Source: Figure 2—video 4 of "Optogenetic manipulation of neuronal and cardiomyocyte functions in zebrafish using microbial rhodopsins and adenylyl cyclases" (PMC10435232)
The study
The authors express light-sensitive microbial proteins in zebrafish neurons or heart muscle cells with the Gal4-UAS system, illuminate the tissue and record what the larvae do, to compare the proteins as optogenetic tools.

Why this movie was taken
It is the example for KnChR, a light-gated cation channel from the alga Klebsormidium nitens, truncated and fused to EYFP (KnChR-3.0-EYFP). It is expressed in hindbrain reticulospinal V2a neurons, part of the locomotor circuit, in one 3-day-old larva (Tg(vsx2:GAL4FF);Tg(UAS-hsp70l:KnChR-3.0-EYFP, myl7:mCherry)). The larva is embedded in agarose with the agarose around the tail cut away. The hindbrain receives 470 nm light for 100 ms (0.4 mW/mm² in the methods); a blue circle marks the light. Single greyscale panel, filmed with an infrared camera (67 fps in the methods), so brightness does not report EYFP or neural activity. The printed clock runs from about -2.0 s to +2.2 s; zero is presumably light onset. No scale bar is visible in the frames supplied.

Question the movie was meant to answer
Does the larva's behaviour change when the hindbrain is illuminated, and if so, when, how and for how long?

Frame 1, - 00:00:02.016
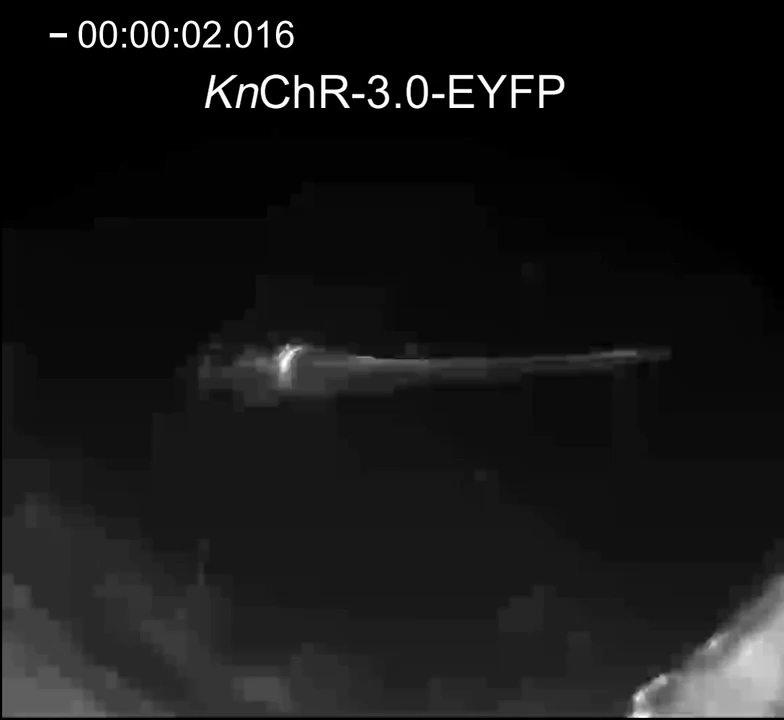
Reticulospinal V2a neurons in the hindbrain of this 3-day-old larva carry KnChR, a cation channel that 470 nm light opens. From other work, these neurons are glutamatergic, driven by vsx2 (chx10), and send axons down the spinal cord, where they excite the motor circuits. Spinal circuits then alternate contraction of left and right trunk muscle from head to tail, and the resulting wave of bending is swimming. Some hindbrain V2a neurons start and sustain swimming, while others steer or stop it.

The experiment asks whether a 100 ms flash is enough to drive this pathway. Open KnChR channels should let cations in, depolarise the neurons and make them fire, and the freed tail serves as the readout because agarose holds the head. Latency and duration should show how quickly the command reaches muscle and whether the circuit outlasts the light.

About two seconds before the flash, the larva appears to be at rest: the trunk and tail lie almost straight behind the head, with only a slight curve toward the tip and no bend that would signal one-sided contraction. This posture suggests low, balanced motor drive, although one frame cannot prove stillness. The bright patch at the head is infrared contrast and does not report channel expression.

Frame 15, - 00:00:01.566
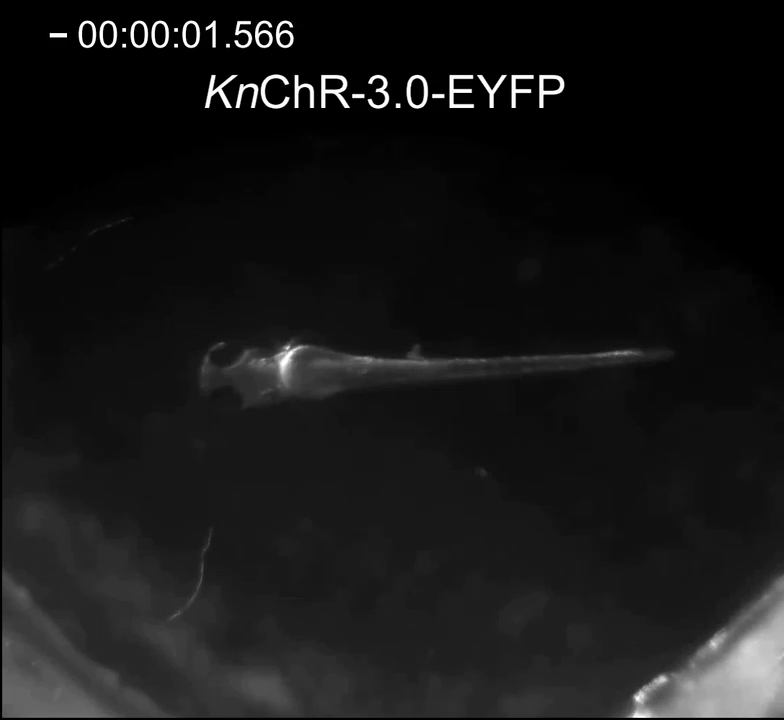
The larva stays at rest through this half second of pre-flash baseline: trunk and tail keep the same near-straight line, with no bend or travelling wave. The head and yolk region look sharper only because the video's compression clears. The paired dark eyes now show that both sides of the body are in view, so left-right bending should be easy to see in this plane.

The spinal motor circuits are therefore not producing a swim bout, although this does not prove that the V2a neurons are silent. KnChR is probably mostly closed under the infrared camera light, and any dark leak through it is not enough to trigger swimming here. From other work, larvae of this age swim in occasional bouts separated by rest, so a short quiet spell is also normal for an unstimulated fish.

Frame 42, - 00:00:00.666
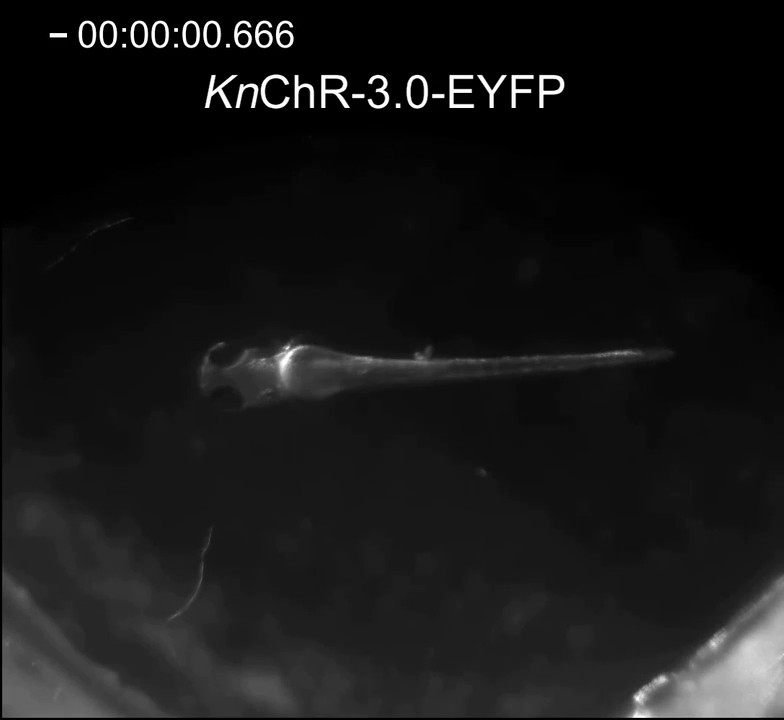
The larva remains at rest, with its trunk and tail on the same line and no bend starting on either side. Neither a single-sided contraction nor a swim wave is visible, so descending drive from the hindbrain is probably staying below what the spinal circuits need to start a bout. A very brief twitch could still fall between the sampled moments.

The quiet baseline now covers about 1.35 s and ends two-thirds of a second before presumed light onset. This strengthens the case that KnChR expression and infrared illumination do not by themselves keep the tail moving. It also means that a movement tightly following the flash would be hard to dismiss as the continuation of an ongoing bout, although a coincidental spontaneous bout can be ruled out only with repeated trials and larvae lacking the channel.

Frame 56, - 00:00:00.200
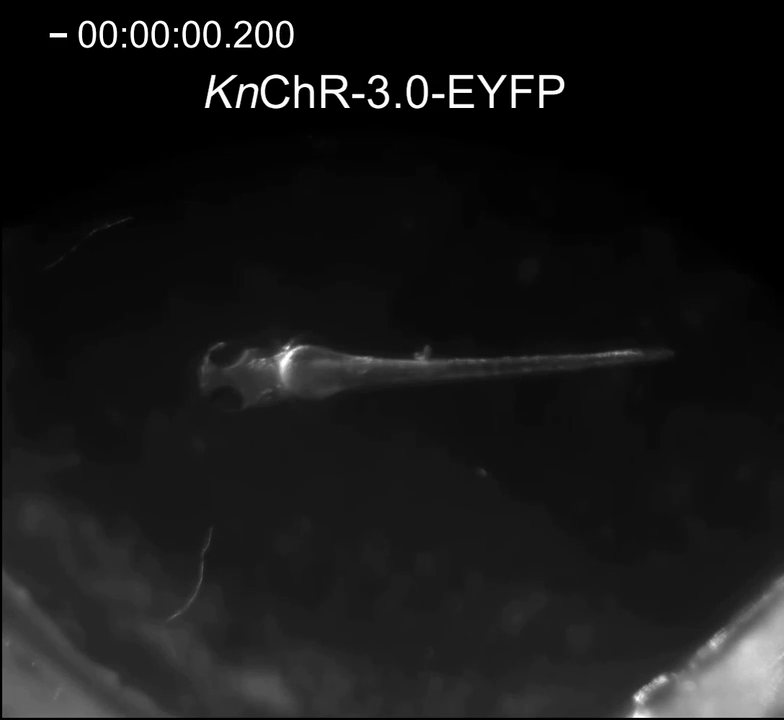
The larva is still at rest: trunk and tail keep the same line right up to 0.2 s before presumed light onset, and no light marker has appeared. The spinal circuits have therefore produced no visible swim bout in about 1.8 s of baseline.

No frame in this interval, at one every 0.033 s, shows a bend. From other work, larval tail beats last only tens of milliseconds, but swimming episodes last much longer: at 2 to 3 days they are infrequent and can run for seconds, and only at 4 to 5 days do they shorten to a few hundred milliseconds (PMC7029186). A bout could not have been missed, and even a single twitch is unlikely. The tail is near its resting midline just before the flash, so the first bend after it, if there is one, can be timed and its side read without residual motion confusing it.

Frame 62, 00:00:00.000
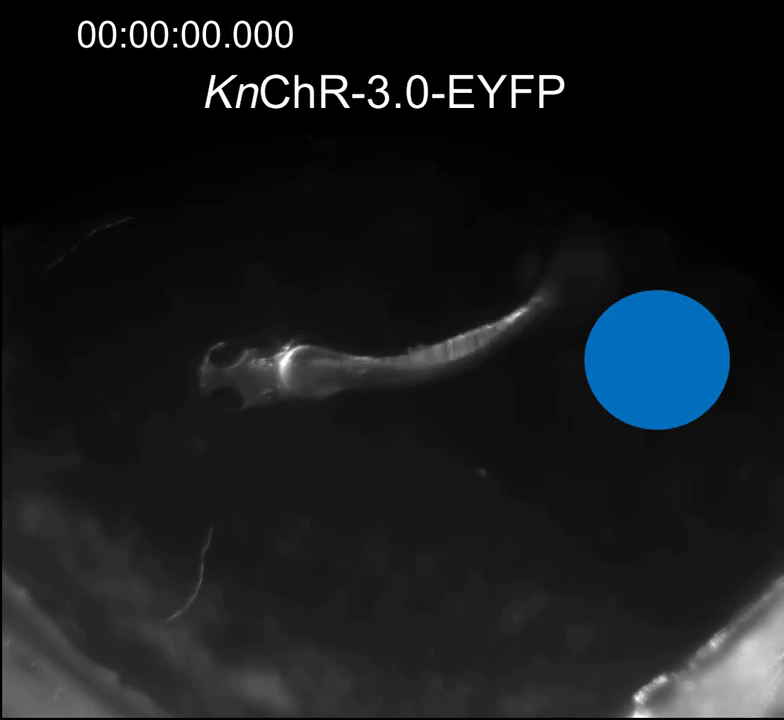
The larva has begun a strong one-sided tail bend, the first visible movement in the record. Trunk and tail hold the resting line up to 0.033 s before zero. In the first frame with the light marker, which is drawn beyond the tail and only signals that the light is on, muscle on the inner side of the curve has presumably shortened, swinging the tail far off axis while the agarose-held head stays put. The blurred tip is still moving fast, and the striped muscle segments show more clearly, perhaps because the tail has rolled.

Probably KnChR current made the V2a neurons fire and their axons recruited spinal motor neurons. Bilateral illumination need not give symmetric bending, since left and right spinal circuits inhibit each other. A bend already this large at zero suggests the light began before this frame, within the 33 ms step, so exact latency is unresolved. It is nevertheless short: startles to a light flash come on average about 183 ms after it (PMC8599482), so a response through the eyes is unlikely. A coincidental twitch remains possible.

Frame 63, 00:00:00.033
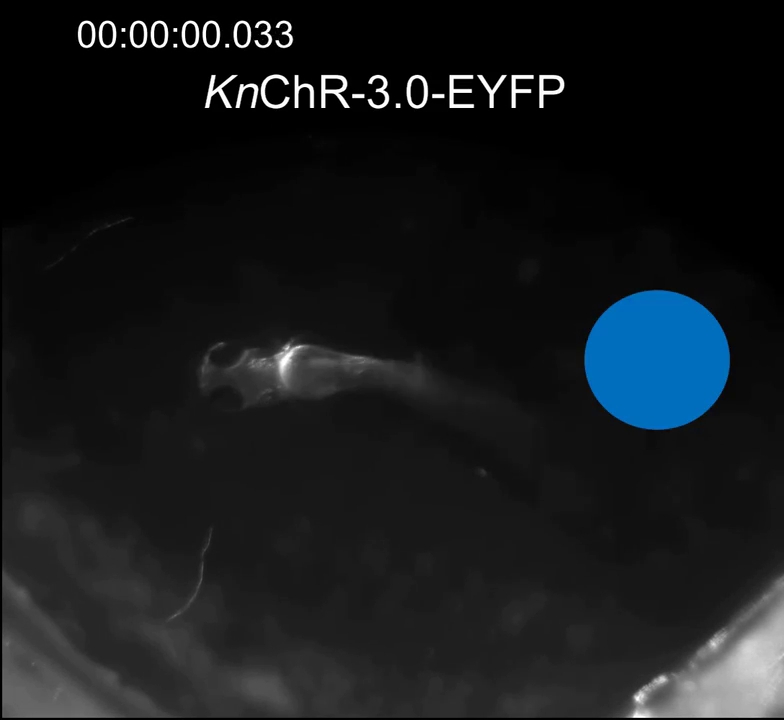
The larva has thrown its tail to the opposite side within 33 ms, so the first bend was not a held one-sided contraction. The tail now curves across the resting line and is smeared along its length, while the head and yolk region stay put. Muscle on the other flank has probably contracted, because elastic recoil alone, damped by water, would be unlikely to carry the tail this far past the midline.

The light is still marked as on, and steady illumination contains no left-right rhythm. The switch therefore probably comes from spinal circuits: V2a drive excites motor neurons on both sides, while commissural inhibitory neurons, known from other work, let one side fire at a time.

This supports the start of swimming, but a startle-like bend and counter-bend would look the same so far. From other work, half a tail beat can take less than 33 ms, so a reversal may have been missed and beat frequency cannot be read here.

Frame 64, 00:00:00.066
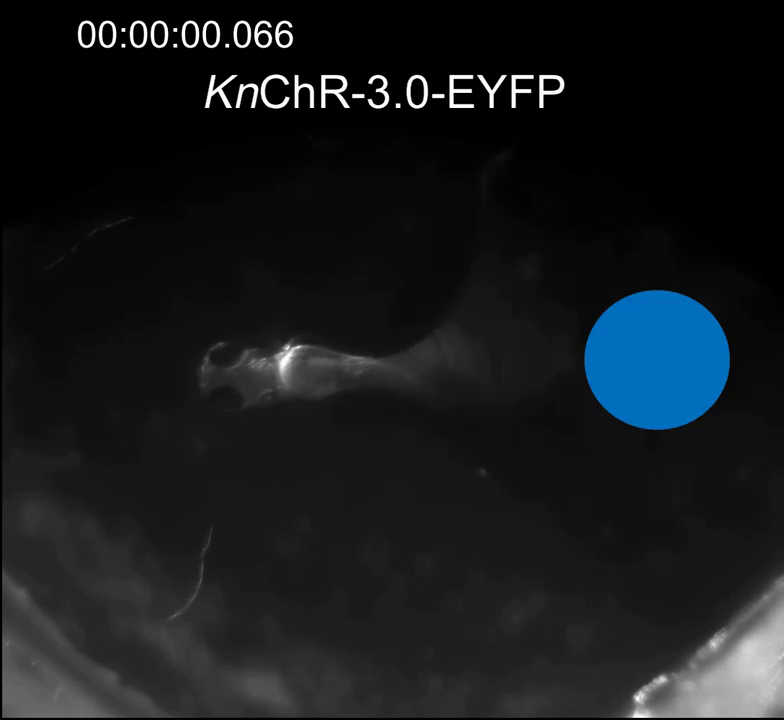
The larva has swung its tail back to the side of the first bend, so the motor output has now alternated across three samples: one side, the other, then the first again. The tail curves steeply away from the body axis just behind the trunk, with its tip pointing almost at right angles, while the head stays fixed. The broad fan-shaped smear suggests a large sweep within one exposure, although blending of video frames could also contribute. Muscle on this flank has probably contracted again.

This repeated switching under constant light favours rhythmic swimming over a single bend and counter-bend, and fits the idea that V2a drive engages spinal left-right circuits. A startle can also lead into swimming, but a visually triggered one would be expected to begin later than this: three bends have already appeared well before the usual latency of a light-flash startle. The bend is large for gentle forward swimming, which hints at strong drive. Because the light is still marked on, the larva has not yet shown whether the rhythm can outlast it.

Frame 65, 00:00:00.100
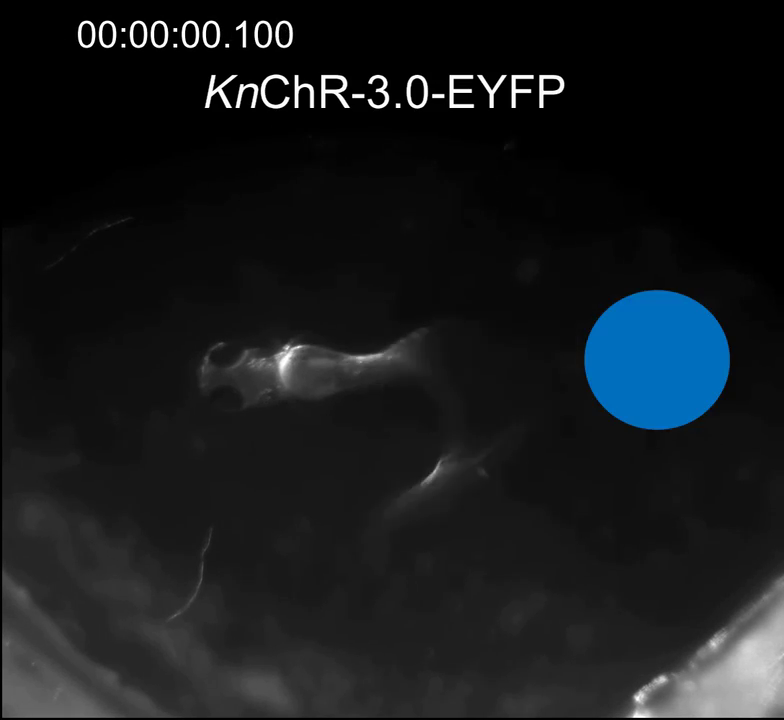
The larva has swung its tail across to the other flank again, so the motor output has now switched sides at every sample since the light came on. This time it also bends both ways at once. Just behind the yolk, the trunk still angles toward the previous side, while farther back the tail hooks sharply the opposite way, its end apparently folded partly back toward the head.

Opposite bends at different body levels are what a travelling wave would produce: spinal segments are probably activated in sequence, with rostral and caudal muscle in different phases of the cycle. Water drag on the tail could also contribute to the S shape, and one posture does not show which way the wave travels. The very deep bend suggests strong recruitment of motor neurons, and resembles an escape or struggle more than gentle forward swimming. The light is still marked on, so persistence after the flash remains untested.

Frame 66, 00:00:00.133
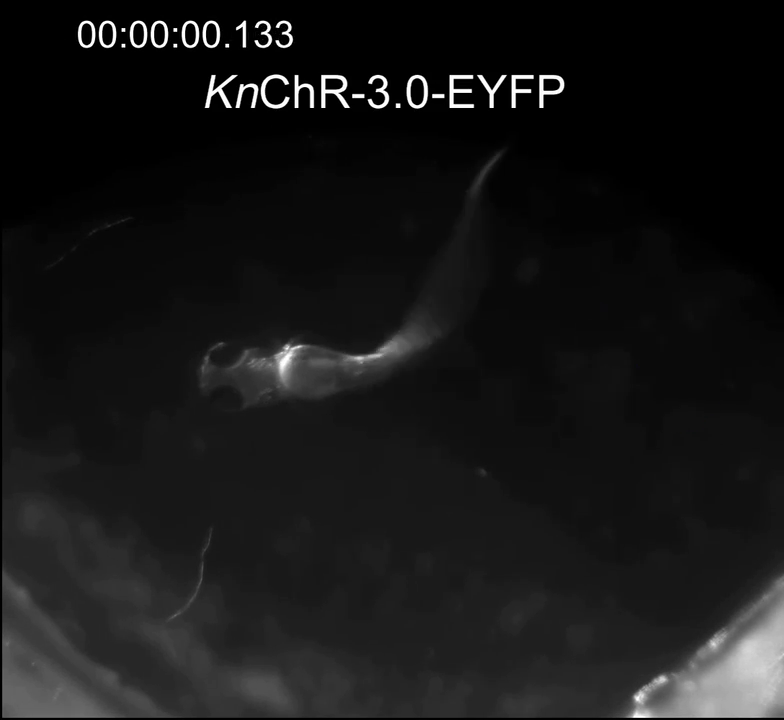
The larva keeps moving as the light goes off: its tail has swung from the deep hook on one flank back to the side of the first bend. The tail rises steeply behind the yolk, its end turns slightly back toward the body axis, and the smear along it shows it was still moving. The light marker has disappeared within this 33 ms step, as expected for a 100 ms flash.

This is the first hint that motor output may outlast illumination, but a single bend so soon after light-off is weak evidence. The spike volley and muscle contraction behind it could have begun while the light was on. If movement continues, spinal circuits may be sustaining their own rhythm, or KnChR may still be conducting: in other work, truncating its C-terminal part greatly slowed channel closing. The next few tail beats should show whether activity persists, though movement alone will not separate these explanations.

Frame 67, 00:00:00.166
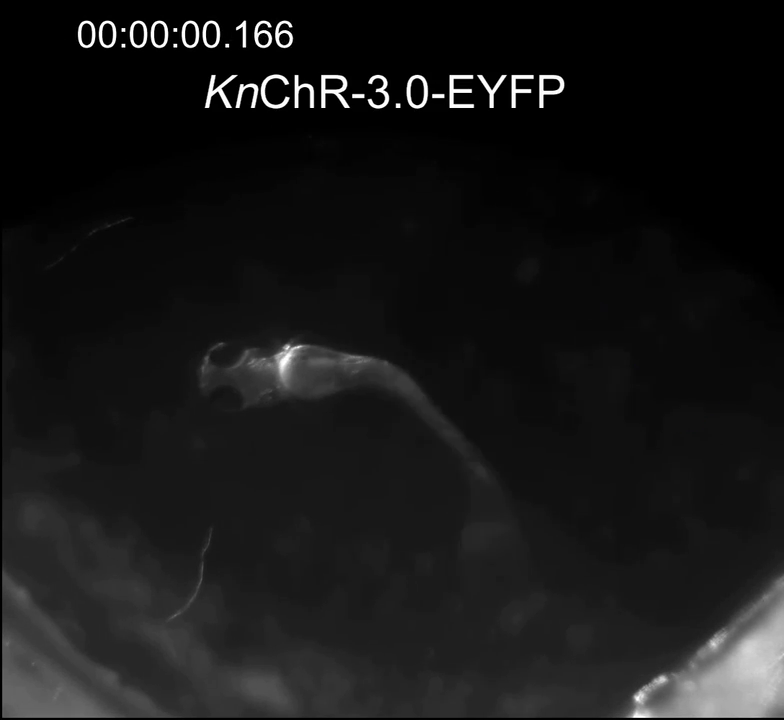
The larva has now swung its tail across to the other flank with the light already off, so its motor output has switched sides at least once in the dark. This is stronger evidence than the last bend: the tail was still on the first side after the marker vanished, and muscle on the opposite flank has probably contracted since. The trunk behind the yolk is fairly sharp while the distal tail fades into a smear, as expected if front segments near their turning point while rear ones still sweep, although a tip always moves fastest.

The sides have alternated across six samples. If the rhythm is steady, that fits about 15 Hz or about 45 Hz, and this sampling cannot choose between them.

Spinal circuits are therefore still generating left-right output shortly after the flash. Lingering KnChR current, continued V2a firing, or the circuits' own momentum could each sustain it.

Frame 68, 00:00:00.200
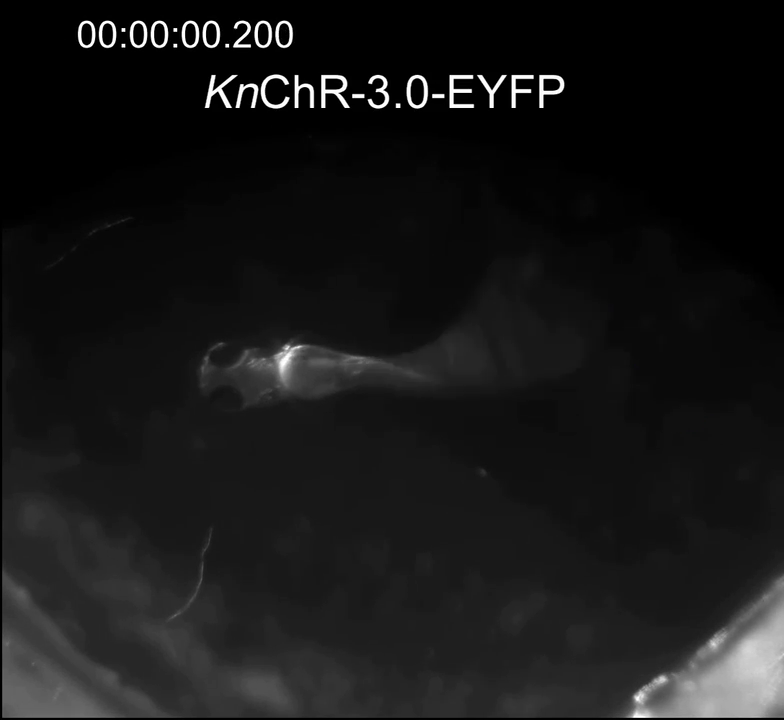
The larva is still swimming 67 to 100 ms after the light went off. Its tail has crossed back to the side of the first bend, a second visible switch of sides in the dark. Delayed muscle response is now a poor explanation: from other work, descending spikes reach muscle within milliseconds and fast muscle twitches last only tens of milliseconds. New motor neuron volleys have therefore probably been fired since the flash, though this does not reveal whether KnChR is still conducting.

The trunk just behind the yolk lies close to the resting axis, while the tail farther back spreads into a broad fan reaching a steep angle. The front body is thus near its midline as the rear sweeps widely, consistent with a phase lag along the body, though the smear hides the direction of travel and may include frame blending. The wide sweep gives no sign yet that the drive is fading.

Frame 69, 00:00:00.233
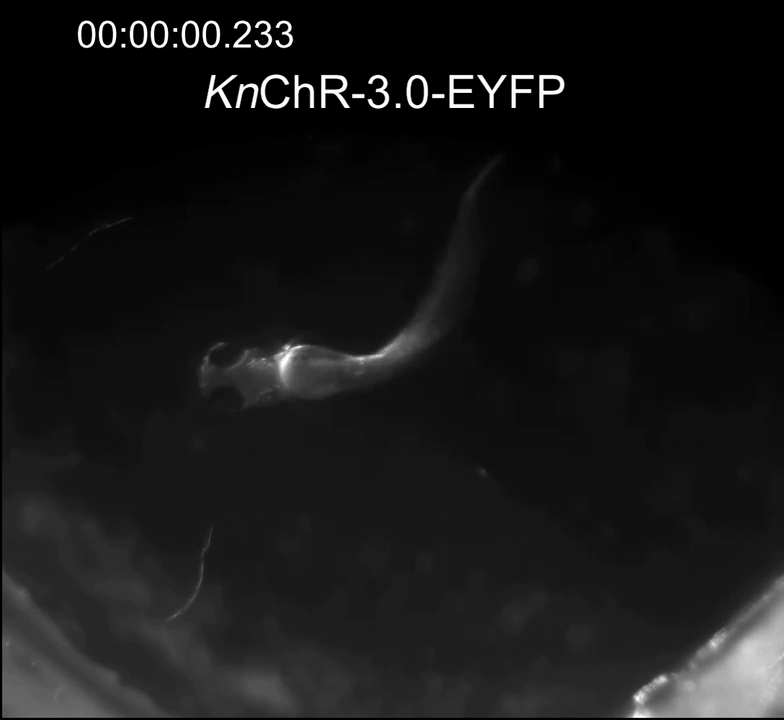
The larva is still bending strongly 100 to 133 ms after light-off, but its tail is on the same side as in the last sample, so the alternation from sample to sample has broken. The trunk now curves steeply just behind the yolk, where it was near the axis before, and the tail is much less smeared, as expected near a turning point. The simplest reading is that one stroke has carried on toward this flank. The tail tip curls gently the other way, which fits a tip trailing the sweep through drag or later activation of caudal segments.

If so, the half-cycle is lengthening, perhaps because drive from the V2a neurons is starting to fall as KnChR closes. A whole beat at about 30 Hz could instead have passed unseen between samples. Either way, the steady 15 or 45 Hz rhythm proposed earlier no longer fits the whole series. Bend size has not clearly declined, so the motor neurons are probably still strongly recruited.

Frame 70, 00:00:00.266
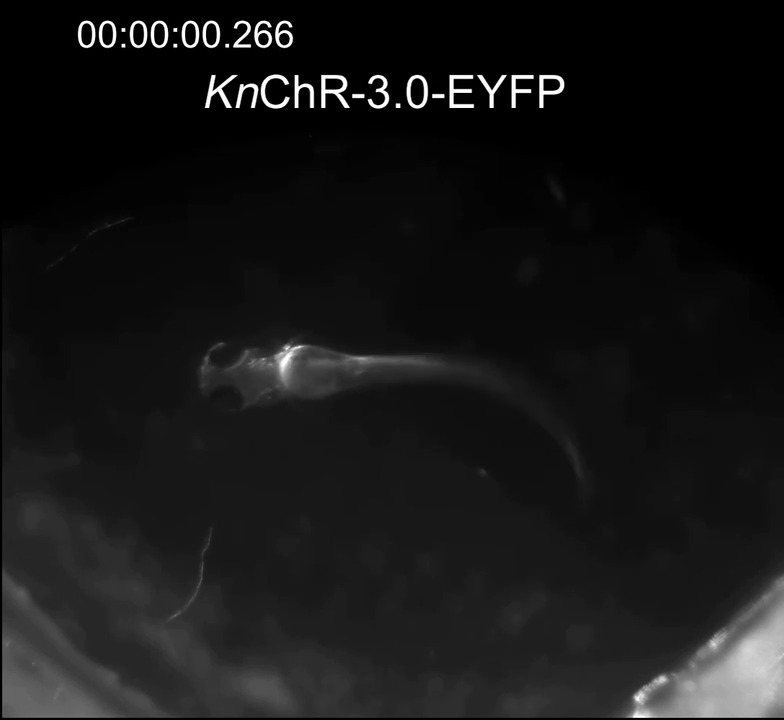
The larva is still swimming 133 to 166 ms after light-off: its tail has crossed to the opposite flank, the third visible switch of sides in the dark. The left-right circuits are therefore still alternating, now for longer than the flash lasted.

The body behind the yolk has returned close to the resting axis, and only the caudal half curves, with its tip nearly at right angles. A tip dragged along by water on the way to this flank should still trail toward the old side, but it leads toward the new one. The rostral trunk has therefore probably already bent this way and begun returning, with the tail lagging as in a head-to-tail wave; contraction limited to caudal segments is an alternative. The first reading would mean a fast beat, weakening my suggestion that the half-cycle is lengthening.

The tip lies closer to the axis than in the last bend, but one mid-cycle posture cannot show fading drive.

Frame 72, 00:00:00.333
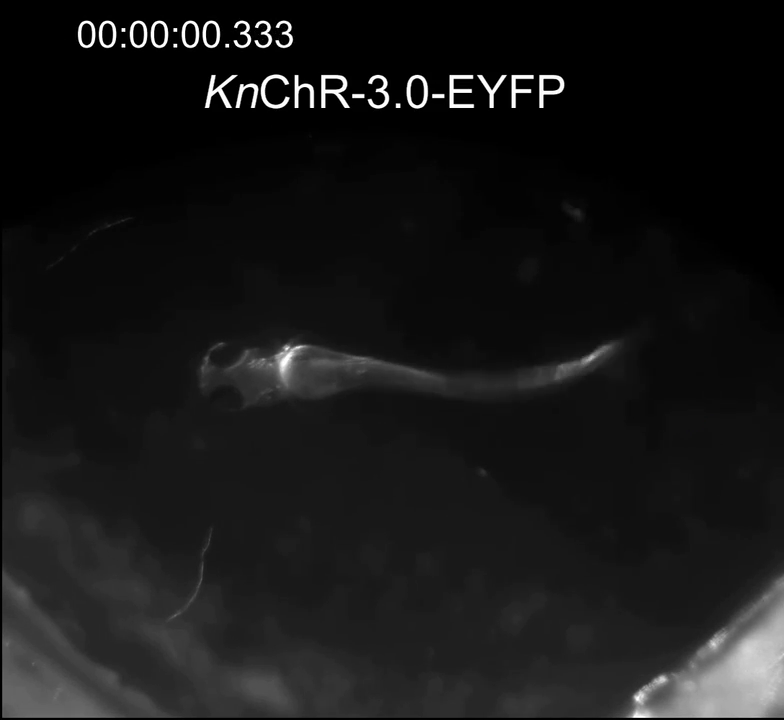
The larva is still swimming 200 to 233 ms after light-off, and its bends now look smaller, the first reasonable sign that motor drive is falling. Its tail swept through the midline in a broad fan, then reached the side of the first bend, a fourth visible switch of sides in the dark. The end rises only moderately and its muscle segments are fairly sharp, so the tail is probably near a turning point well short of the earlier steep bends.

The trunk leans toward the opposite flank, giving a shallow S, as expected if trunk and tail segments remain out of phase. Because the trunk moved further toward that flank while the tail left it, my suggestion that it was already returning is weaker, unless a beat passed unseen.

Fewer motor neurons may be recruited as KnChR closes or V2a firing declines. A shift from escape-like bends to ordinary swimming would look similar.

